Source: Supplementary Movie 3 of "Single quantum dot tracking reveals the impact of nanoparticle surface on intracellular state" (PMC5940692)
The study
The authors put fluorescent quantum dots (QDs, 605 nm emission) with five different polymer coatings into living cultured cells by osmotic pinosome lysis (10 min in hypertonic medium with QDs, then 3 min in hypotonic medium to burst the pinosomes). They track individual spots and measure their movement and brightness.

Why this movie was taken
It is the representative example for one coating, pCOOH (polydentate, carboxylic acid, negatively charged), in a Chinese hamster ovary (CHO) cell; companion movies show the other coatings. Left: a still brightfield image with the nuclear stain (Hoechst) in blue. Right: the corresponding HILO fluorescence movie of the QDs (white), in one focal plane. Bromocresol green in the medium quenches QDs outside the cell. Single QDs blink on and off. Imaging was at 19.6 frames per second at 37 °C, within 45 min of delivery; the movie is described as real-time and has no printed clock. Many file frames appear duplicated. Scale bar 10 µm.

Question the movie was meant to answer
After delivery, how do pCOOH-coated QDs move inside the cell, and do they appear as single particles or clusters?

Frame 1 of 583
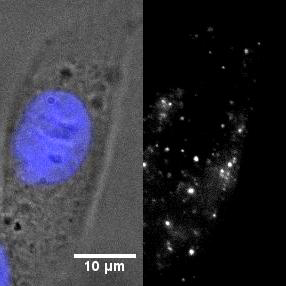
The system is the cytoplasm of a living CHO cell, probed by foreign nanoparticles. The cell took up medium containing QDs into pinosomes, and hypotonic shock was meant to burst these vesicles and free the QDs into the cytosol. A free QD should diffuse among cytoskeleton, organelles and ribosomes; one that binds a structure should jiggle in place; one still inside a vesicle may sit still or ride motors along microtubules. The experiment asks which of these the negatively charged pCOOH coat favours, and whether it keeps QDs apart.

At this moment the cell holds a mixed population: a few intense spots, many faint ones, and hazy patches beside and below the nucleus. Signal stops near the cell margin, as expected if bromocresol green quenches outside QDs. Much of the upper nuclear area is dark, consistent with exclusion from the nucleus; spots overlying other parts of it probably lie in cytoplasm above or below, since coated QDs are generally too large to pass nuclear pores passively.

The intense spots may be clusters or QDs retained in vesicles, and the haze may be defocused or fast-moving particles smeared during exposure. Brightness alone cannot decide: blinking to darkness would favour single QDs, and motion needs later frames.

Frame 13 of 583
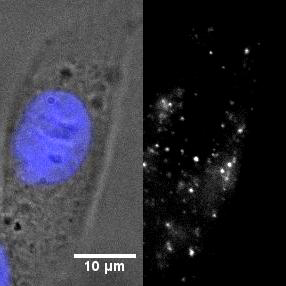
Most of the bright QDs are held in place by something in the cytoplasm: over about 0.6 s at the stated frame rate, the intense spots below and beside the nucleus stay within about 0.2 µm of where they began. A QD diffusing freely at about 1 µm²/s would typically wander more than a micrometre in that time, so these are probably bound, caged by the cytoskeleton or still inside vesicles. None shows a directed run, though the interval is too short to exclude slow motor transport.

What changes is brightness. The strong spot just below the nucleus drops, recovers and drops again without vanishing, which suggests several QDs blinking independently, although small shifts in focus could do the same. One QD near the upper end of the cell brightens in place, while a faint one near the margin almost disappears, as expected for one or very few emitters. The haze persists, so a fast, unresolved population remains possible but unproven.

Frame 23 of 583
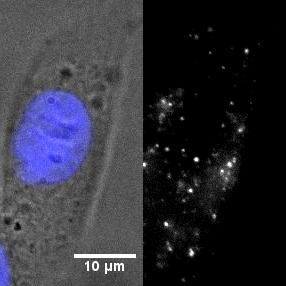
Most of the bright QDs remain held in place. Through probably another half second or less, the intense spots beneath the nuclear area and in the hazy patch beside it barely shift, which adds weight to binding, caging or vesicle retention, though it cannot tell these apart.

The spot just below the nucleus flares briefly, then returns to its earlier level without moving, again suggesting several QDs together, one or more switching on briefly. In the lower cytoplasm, another spot brightens sharply and stays bright, while its centre shifts about 0.3 µm and then holds. That could be a small hop within a cage or of a vesicle, but a neighbouring emitter switching on would displace the centre in the same way, so it is not evidence of motor transport. A small spot near the upper end of the cell flickers to near darkness, behaving more like one or very few QDs.

The haze remains unresolved, so a mobile fraction is still possible.

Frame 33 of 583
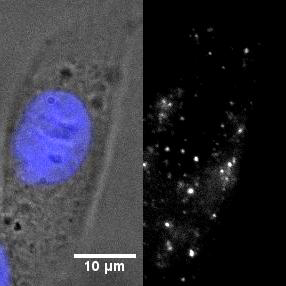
The brighter QDs stay confined, and over about 0.5 s the changes are mostly blinking on fixed positions. A small QD at the nucleus's side margin fades and is not visible at the end. That suits one or very few emitters switching off, although a move out of the focal plane would look the same. Near the upper end of the cell, a faint QD recovers strongly at almost the same site, which favours blinking there.

The spot just below the nucleus flares again at the end without moving much. Repeated flares above a level that never goes dark strengthen the case for several QDs held together, perhaps in a vesicle or a cluster.

One bright spot in the lower cytoplasm shifts by about 0.2 µm. This could be caged jiggling or a neighbouring emitter's changing contribution, and is too small to show motor transport. The haze persists without resolvable tracks, so a fast-diffusing fraction remains unproven.

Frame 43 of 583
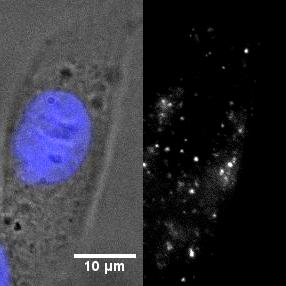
Blinking within confined QDs still dominates, over about 0.5 s. In the lower cytoplasm, a bright QD spot that had held its place fades in steps to the level of the surrounding haze within about 0.25 s and stays down. A single emitter would be expected to switch off at once, so several emitters switching off one after another, or a small group slipping out of focus, fits better.

The spot just below the nucleus dims at the same time but persists, and its centre then sits about 0.2 µm from where it was. Several QDs sharing a small cluster or vesicle would do this as their relative contributions change, although slight caged movement fits too.

The small QD at the nucleus's side margin that had just faded is back at once and flickers on at the same site, which favours blinking. Another in the patch beside the lower nucleus flares briefly, then fades. The bright neighbours barely move, so whole-cell drift or refocusing does not explain these changes. No directed run appears, and the haze remains unresolved.

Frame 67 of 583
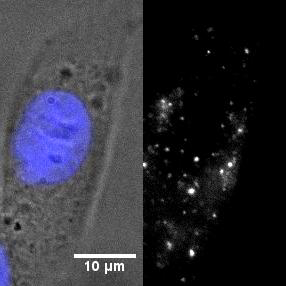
The brighter QDs stay trapped for longer: over about 1.2 s, the intense pair in the patch beside the lower nucleus, the spot overlying the lower nuclear area and the brightest spot low in the cytoplasm each remain within about 0.1 µm of their sites. The longer interval makes slow free diffusion less likely and strengthens the case for binding, tight caging or vesicle retention.

The spot just below the nucleus dims, flares, eases and flares again at the end, reaching a level like that of its earlier flares, while its centre jitters by up to about 0.25 µm. Such graded swings without darkness again fit several QDs held together, although slight focus shifts could contribute.

Near the nucleus's edge, a QD fades and stays faint, while its neighbours dim less. Near the upper end of the cell, a weak pair gives way to one brighter spot about 0.3 µm away at most; alternating blinking of neighbours or a small caged hop could explain this. No directed run appears, and the haze stays unresolved.

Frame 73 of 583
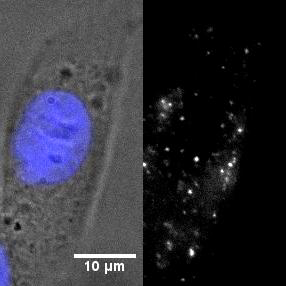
The cluster-like spot just below the nucleus loses much of its light in one abrupt step early in this interval, about 0.3 s long, then stays dimmer but lit. Its centre ends about 0.2 µm from where it was, while the spot overlying the lower nuclear area and the bright pair beside the lower nucleus hold their brightness and position, so a general focus shift is unlikely. One or more QDs switching off beside others that keep emitting would explain both the step and the shift. Loss of a QD from the group, or a small caged movement, remains possible.

In the patch beside the lower nucleus, a weak spot beneath the pair brightens midway and persists, probably a QD turning on or entering focus. Near the upper end of the cell, the single spot that had replaced the weak pair fades again at nearly the same site, as expected for few emitters. No directed transport appears, and the haze gives no resolvable tracks.

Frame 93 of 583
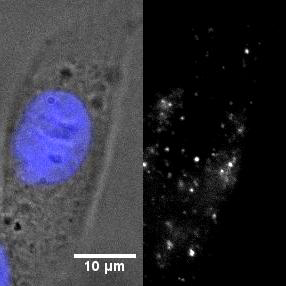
The spot just below the nucleus is now the least firmly held of the brighter QDs. Over about 1 s its centre moves about 0.3 µm up toward the nucleus and to one side, mostly by midway, then settles and ends dimmer. The bright pair beside the lower nucleus and the spot overlying the lower nuclear area stay put, so the cell has not drifted. A vesicle or cluster shifting in its cage would fit. So would a changing balance of blinking QDs within one group. The movement stops too soon to suggest motor transport.

A weak QD between the nucleus and the lower cytoplasm, which until recently had held its site, begins to wander and ends about 0.4 µm nearer the nucleus. It moves as a single spot among still neighbours, so this is probably real local mobility.

Elsewhere, emission switches at fixed sites. The lower cytoplasmic spot that had gone dark flares early at the same site, then fades into haze over a few tenths of a second. Toward the upper end of the cell, one weak QD disappears past midway as another near the margin brightens and stays bright. Opposite changes argue against a general focus shift and suit few-emitter blinking. The haze still yields no tracks.

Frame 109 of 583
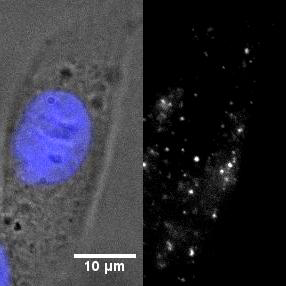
The spot just below the nucleus behaves like a cluster or vesicle on a short tether. Over about 0.8 s, it brightens early, dims again and ends about 0.2 µm back from the nucleus, partly reversing its last displacement. A reversal fits caged jiggling, or a changing balance of blinking QDs within one group, better than motor-driven travel. The spot overlying the lower nuclear area and the bright pair beside the lower nucleus hold their places, so the cell itself has not drifted.

The weak QD between the nucleus and the lower cytoplasm keeps wandering, now about 0.4 µm sideways, while fixed neighbours do not follow it. A change of heading fits slow diffusion better than a motor run.

Other QDs switch at fixed sites. The lower cytoplasmic site brightens early, then drops into haze before midway. A weak QD near the lower nuclear edge appears at about that time and then stays put. Beneath the bright pair, the weaker QD brightens, blurs into haze and sharpens again at nearly the same position. These out-of-step changes suit blinking, though local movement through focus could contribute. The haze still gives no tracks, so a fast-diffusing fraction remains unproven.

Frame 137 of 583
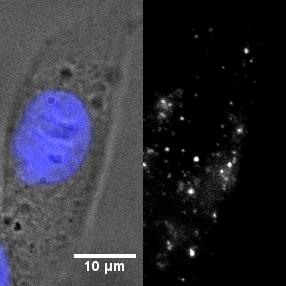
The spot just below the nucleus now looks more like several QDs fixed side by side than one particle on a tether. Over about 1.4 s it dims, recovers, dims again and brightens at the end, and each time it dims its centre sits about 0.2 µm nearer the nucleus, returning as it brightens. Light switching between neighbouring emitters explains that pairing simply, so my earlier preference for a tethered jiggle should be weakened, though a cluster moving slightly in focus is not excluded.

The weak QD between the nucleus and the lower cytoplasm moves a further 0.5 µm or so and now lies a little over 1 µm nearer the nucleus than where it had been held. Held neighbours stay put, so at least one QD is slowly mobile.

At the side margin of the nucleus, another spot flares twice at one site with dimmer spells between, again suiting blinking. Beside the lower nucleus, one member of the bright pair dims early and stays weaker while its partner holds steady. Beside the upper nucleus, a distinct spot sharpens out of haze late on, either turning on or entering focus.

The spot overlying the lower nuclear area stays put and bright, extending the evidence for binding, caging or vesicle retention. No directed run appears, and the haze gives no tracks.

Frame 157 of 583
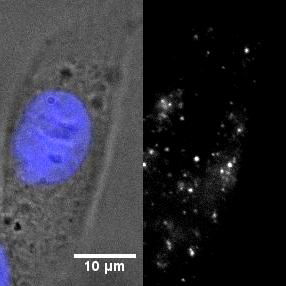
The spot just below the nucleus again behaves like several QDs fixed side by side. Over about 1 s it dims sharply, recovers within a few frames and is weaker again at the end, and in both dim phases its centre lies about 0.2 µm nearer the nucleus. This repeat strengthens the shared-group reading, since one particle wandering on a tether need not link position to brightness. It still does not show whether a vesicle or an aggregate holds the group.

At the side margin of the nucleus, a hazy patch ends as a compact spot, while a faint neighbour of the bright spot near the upper end of the cell is lost and another weak spot appears elsewhere there. These are probably QDs switching on or off, though entering or leaving focus is possible. The weak QD that had wandered toward the nucleus now stays within about 0.3 µm.

The spot overlying the lower nuclear area and the bright pair beside the lower nucleus stay in place, so confinement persists. No directed run appears, and the haze still hides any fast-diffusing fraction.

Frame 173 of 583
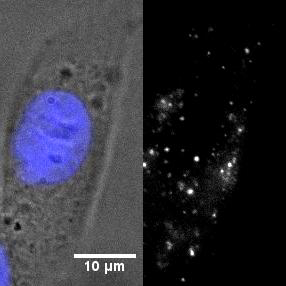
The spot just below the nucleus still looks like several QDs held close together, but this interval complicates the earlier pairing. Over about 0.8 s it brightens, dims, then brightens again. During the middle dim phase its centre lies about 0.2 µm farther from the nucleus than at the start. Dimming therefore does not always bring the centre nearer the nucleus, as my previous two notes suggested. Different members of the group may be blinking off, or the whole group may be shifting slightly.

In the lower cytoplasm, the same site that flared before lights up intensely midway and returns to haze within about 0.3 s. Its return at one place favours emitters briefly switching on there over a mobile QD or vesicle crossing focus, though no track decides it. A weak QD overlying the nuclear area appears around the same time and stays in place.

The strong spot overlying the lower nuclear area and the bright pair beside the lower nucleus remain confined, arguing against cell drift. No directed run appears.

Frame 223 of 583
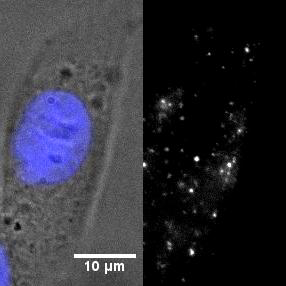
Strong confinement now holds over the longest interval so far, about 2.6 s. The QD spot overlying the lower nuclear area and the brighter member of the pair beside the lower nucleus end within about 0.1 µm of their sites. Free diffusion at even 0.01 µm²/s would typically carry a particle about 0.3 µm, so binding, tight caging or vesicle retention remains likeliest.

The group just below the nucleus swings in brightness throughout, and its centre jitters by about 0.2 µm in either direction without a lasting shift. It sits farther from the nucleus in one dim spell and nearer in the next, so different members of a held group probably switch at different times; small movements of the whole group fit too.

At the side margin of the nucleus, one spot loses most of its light, largely early on, through emitters switching off or a focus change. The lower cytoplasmic site flares briefly without a resolvable path. The haze below and beside the lower nucleus has by now lost about a third of its starting brightness, while the patch beside the upper nucleus changes little. Unresolved QDs there may be bleaching, entering long dark states or leaving focus. No directed run appears, and a fast-diffusing fraction remains unproven.

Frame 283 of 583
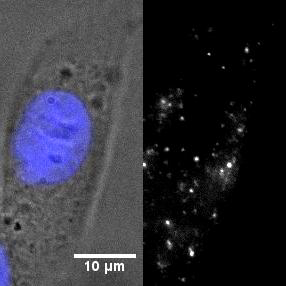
The QDs remain confined over about 3 s, the longest interval yet. The strong spot overlying the lower nuclear area and the brighter member of the pair beside the lower nucleus end within about 0.1 µm of their sites, extending the case for binding, tight caging or vesicle retention.

The lower cytoplasmic site lights up twice around midway, falls back to haze, then lights up more strongly at the end within about 0.2 µm of the first flare. Returning to one spot favours emitters switching on at a held site over a mobile QD crossing focus by chance, although a tethered vesicle bobbing through focus is possible.

The weak QD that had wandered toward the nucleus starts back late in the interval, about 0.5 µm away from it, and fades as it goes. Reversing its path fits slow diffusion.

The group just below the nucleus brightens early, then drops by midway and stays dimmer, finishing almost where it began. The brightest spot low in the cytoplasm intermittently shows a second lobe nearer the nucleus, so it probably contains at least two emitters or small groups. No directed run appears, and the haze yields no tracks.

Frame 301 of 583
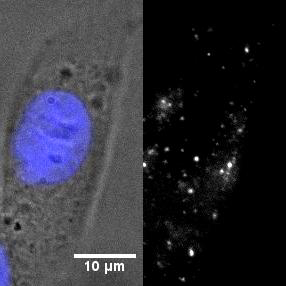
The lower cytoplasmic site that lit up last time now switches off where it stands, over an interval of about 0.9 s. It stays bright for the first 0.2 s, loses more than half of its light between successive exposures, and is haze by midway without recovering. No departing track appears and its neighbours hold place, so QDs blinking off at a held site remain likelier than a mobile particle crossing focus, though a quick dip out of focus would look similar.

Just beyond it, an elongated spot briefly resolves into two lobes and ends as a faint one. At least two emitters or small groups probably sit side by side there, as in its brighter neighbour.

The group below the nucleus brightens, dims and brightens again before settling, with its centre within about 0.3 µm. Nearer the nucleus, a weak QD turns on or enters focus in the second half and stays put. The strong spot overlying the lower nuclear area and the pair beside the lower nucleus barely move. No directed run appears, and the haze remains unresolved.

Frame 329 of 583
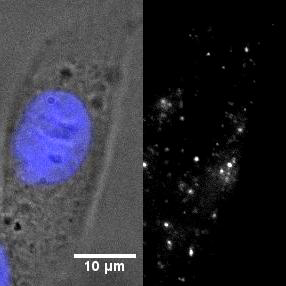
The lower cytoplasmic site that had gone dark emits again, twice, over about 1.4 s. It flares early, fades to haze by midway and is intense again at the end, with no resolvable path in or out. Returning flares at essentially one place strengthen the case for blinking QDs held there. However, the last flare sits roughly 0.3 µm to one side of the previous one, so the site may hold more than one emitter, or a tethered vesicle moving slightly through focus.

Between that site and the nucleus, the weak wandering QD is nearly lost, then is bright again within a few tenths of a second, roughly 0.6 µm to one side. It is probably the same QD, still mobile, though a second one could have switched on.

The elongated spot just beyond the intermittent site brightens early and stays stretched, while the brightest spot low in the cytoplasm briefly splits into two lobes midway, consistent with small groups of QDs. At the side margin of the nucleus, a patch loses its bright spots late on, probably by emitters switching off or leaving focus.

The strong spot overlying the lower nuclear area and the bright pair beside the lower nucleus hold their positions, so confinement persists. No directed run appears, and the haze still yields no tracks.

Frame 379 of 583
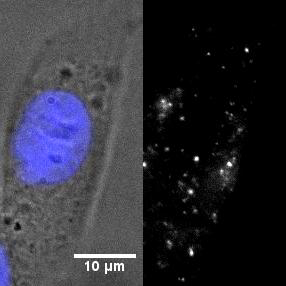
One QD is clearly mobile while most stay held. Over about 2.6 s, the weak QD between the lower cytoplasmic site and the nucleus slides about 1.3 µm away from the group below the nucleus, mostly within 1.5 s, then slows. It is visible at successive positions along the way and its neighbours do not move. This is the nearest thing yet to a directed run: a brief motor step is possible, but slow diffusion can also produce one such excursion by chance.

The lower cytoplasmic site goes dark again, completing another cycle of emission at a place where QDs seem to be held. It stays bright to about midway while its centre shifts about 0.3 µm toward the nucleus, then weakens into haze. No track leads away, so emitters switching off remain likeliest. The shift fits one neighbour taking over from another, or a tethered vesicle moving slightly and then leaving focus.

At the side margin of the nucleus, a spot dims, flares midway and ends as faint haze, while beside the upper nucleus a second spot becomes distinct near its partner by the end. Opposite changes again argue against a general focus shift. The group below the nucleus dips and recovers.

The strong spot overlying the lower nuclear area and the brighter spot of the pair beside the lower nucleus still hold within about 0.1 µm, so confinement persists for them. The haze yields no tracks.

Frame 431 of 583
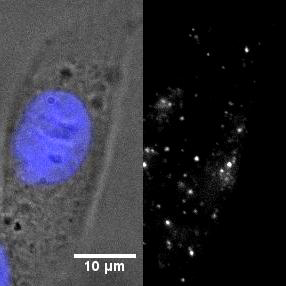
The lower cytoplasmic site that went dark in the last interval lights up again. It is faint haze for almost all of this interval, about 2.7 s, then becomes intense within the last 0.3 s or so, near where earlier flares appeared. No incoming track is visible. This further supports blinking QDs held at a preferred site, though a tethered vesicle returning to focus is still possible.

The weak mobile QD between that site and the nucleus brightens early and keeps wandering, but now within a region about 0.6 µm across. After the long slide before it, this stall fits slow diffusion or a brief transport step better than continuous transport. At the nucleus's side margin, a cluster brightens, fades midway and ends as a distinct bright pair, while the patch beside the upper nucleus dims. The group beneath the nucleus swings in brightness and ends weaker. These out-of-step changes point to local emitters rather than general refocusing.

The strong spot overlying the lower nuclear area and the pair beside the lower nucleus barely move, so confinement persists. No directed run appears, and the haze yields no tracks.

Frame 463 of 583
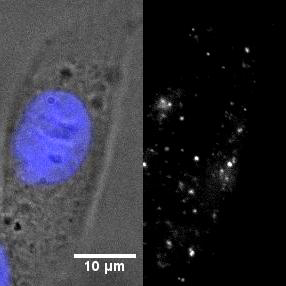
The lower cytoplasmic site switches off again, completing another on-off cycle at a place where QDs appear to be held. Over about 1.6 s, it stays lit past midway with brief dips, then falls to haze within about 0.2 s, with no track leading away. Emitters blinking off remain likeliest, although a vesicle leaving focus could look similar.

The weak mobile QD between that site and the nucleus keeps moving: it fades, brightens about 0.4 µm nearer the nucleus, then drifts back about 0.7 µm. It passes through the positions in between while its neighbours stay still, so real slow movement fits better than fixed neighbours taking turns to emit. The reversal fits diffusion rather than a motor run.

Near the lower nuclear edge, a weak QD goes dark before midway and stays faint. The weaker member of the pair beside the lower nucleus dims at about that time and only partly recovers, while the patch beside the upper nucleus brightens later. The strong spot overlying the lower nuclear area and the pair's brighter member barely move, so confinement persists for them and general refocusing is unlikely. No directed run appears.

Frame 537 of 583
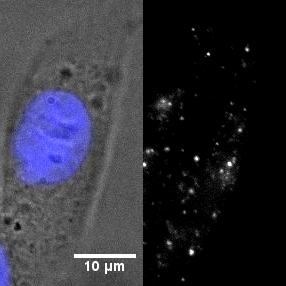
The brighter QDs remain trapped through the longest interval so far, about 3.8 s: the strong spot overlying the lower nuclear area and both members of the pair beside the lower nucleus end within about 0.1 µm of their sites. Binding, tight caging or vesicle retention still fits best.

The weak mobile QD between the nucleus and the lower cytoplasmic site does not share this. It moves nearly 1 µm toward the nucleus, turns back and then returns, always as one small spot.

Below the group beneath the nucleus, a weak QD dims early, and another about 1.7 µm to one side brightens later. Both are visible together, so these are two held emitters rather than one that hopped. The intermittent lower cytoplasmic site flares twice, most strongly past midway, then returns to haze after a brief flicker, with no resolvable path in or out.

The group beneath the nucleus flares early, drops, partly recovers and ends dimmer, while a spot nearer the cell margin brightens before partly fading. Near the upper end of the cell, a weak QD goes nearly dark midway and returns at the same place, strong evidence for blinking by one or very few emitters. No directed run appears, and the haze still leaves a fast-diffusing fraction unproven.

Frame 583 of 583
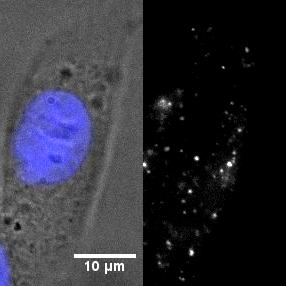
The cell still holds its brighter QDs in place, while emission switches around them. Over about 2.3 s, the strong spot overlying the lower nuclear area and the bright pair beside the lower nucleus barely move. The intermittent lower cytoplasmic site flares early and is gone about a quarter second later. Above it, the weak mobile QD brightens at about the time of that flare, wanders over about 0.7 µm, then goes dark at the end. Near the upper end of the cell, a bright spot dims from midway and goes dark in the last third of a second, while a neighbour ends brighter. These opposite changes favour blinking over refocusing. The group beneath the nucleus swings in brightness within about 0.3 µm.

As a whole, the movie shows a mixed population: weak spots behaving like one or very few QDs, and steadier ones probably containing several. Confinement dominates what can be followed, but one weak QD wandered slowly over about 2 µm, spreading with time as a diffusing particle does at a few hundredths of a µm²/s. No sustained motor-driven run appeared. The haze below and beside the lower nucleus has lost about half its light, while the patch beside the upper nucleus has not, so unresolved QDs there probably bleached, stayed dark or left focus. Slow, bright particles are the easiest to follow, so the haze may still hide freely diffusing QDs.

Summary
The CHO cell took pCOOH-coated QDs into pinosomes, and hypotonic shock was meant to burst these and release the QDs into the cytosol. Each QD's motion then depends on whether it diffuses, binds something, is caged or remains enclosed.

Over the whole movie, about 30 s if all 583 distinct frames were taken at 19.6 per second, the brighter spots stayed held. The strong spot overlying the lower nuclear area and the bright pair beside the lower nucleus end within about 0.1 µm of where they began (frames 1 and 583). Emission kept changing at held sites. The group below the nucleus swung in brightness while its centre jittered within about 0.2–0.3 µm. A lower cytoplasmic site flared more than a dozen times: lit at the start, dark at about 3 s, lit again at about 17 s and dark at the end (frames 1, 67, 329, 583). Much of the upper nuclear area stayed dark, consistent with nuclear exclusion.

One weak QD between that site and the nucleus was mobile. It held still for about 3 s, wandered a little over 1 µm toward the nucleus (frames 73–137), came back, slid about 1.3 µm sideways (frames 329–379) and kept wandering. Its spread grew with time as for diffusion at about 0.02–0.05 µm²/s, whereas the held spots did not spread. No sustained directed run was visible. The haze below and beside the lower nucleus lost about half its light, while the patch beside the upper nucleus kept its own.

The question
The movie answers this largely for the QDs that can be followed: most are confined, most clearly from frame 1 to frame 583 and in the intervals ending at frames 283 and 537, and a slow mobile minority exists. This agrees with the authors' description of a large immobile fraction and lower clustering. In the companion pPEG movie, described as having a high mobile fraction, fewer spots still have a spot at the same site 1 s later (roughly half, against about 70% here), although differences in brightness make that comparison rough.

The QDs appear as a mixture. Weak spots near the upper end of the cell go dark and return in place (frames 463–537), like one or very few QDs. Brighter spots flare without going dark (group below the nucleus) or show two lobes (lowest bright spot, frames 283–329), so they probably contain several. The strongest spots are at the display limit, so steps in their brightness may be hidden.

Binding, tight caging and unburst vesicles cannot be separated by eye. In COS-7 cells, tracking at 2.4 ms intervals found free QDs diffusing at about 10 µm²/s beside a slow class at 0.06 µm²/s, whose share fell when actin was depolymerised [PMC5364406]. A QD that fast would move more than a micrometre per frame here and blur away, so the freely diffusing fraction is unknown. One cell cannot show what the coating itself causes.

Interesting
First, the weak mobile QD moves about as slowly as the slow class in COS-7 cells. It could be a QD hopping through the cytoskeletal mesh or one inside a small drifting vesicle; its long slide might also include a brief motor step. I moderately favour a passive particle because it repeatedly turns back. Repeating this with actin or microtubules disrupted, beside an endosome marker, would test it.

Second, the lower cytoplasmic site keeps returning to light, with centres spread over a few tenths of a micrometre. It could be a few blinking QDs on one structure, or a tethered vesicle bobbing through focus. I moderately favour the first, but some of its fades are gradual. Two-plane imaging with an endosome marker would test this.

Third, the haze keeps its place but not its brightness. A stable pattern could be held, out-of-focus vesicles, a thicker cell region, or a freely diffusing pool that has already spread evenly, so it does not by itself argue against fast QDs. Loss of half the light in some regions but not beside the upper nucleus argues against a simple focus change and suggests local bleaching, long dark states or departure. My confidence is low; millisecond imaging, z-stacks and a vesicle marker would decide.

Fourth, if the panels are aligned, the strong spot over the nucleus lies close to a small Hoechst-poor area. QDs in a nuclear envelope fold are possible, but chance overlap above or below a nucleolus is likelier. My confidence is low; confocal z-stacks with lamin and nucleolar markers would decide.

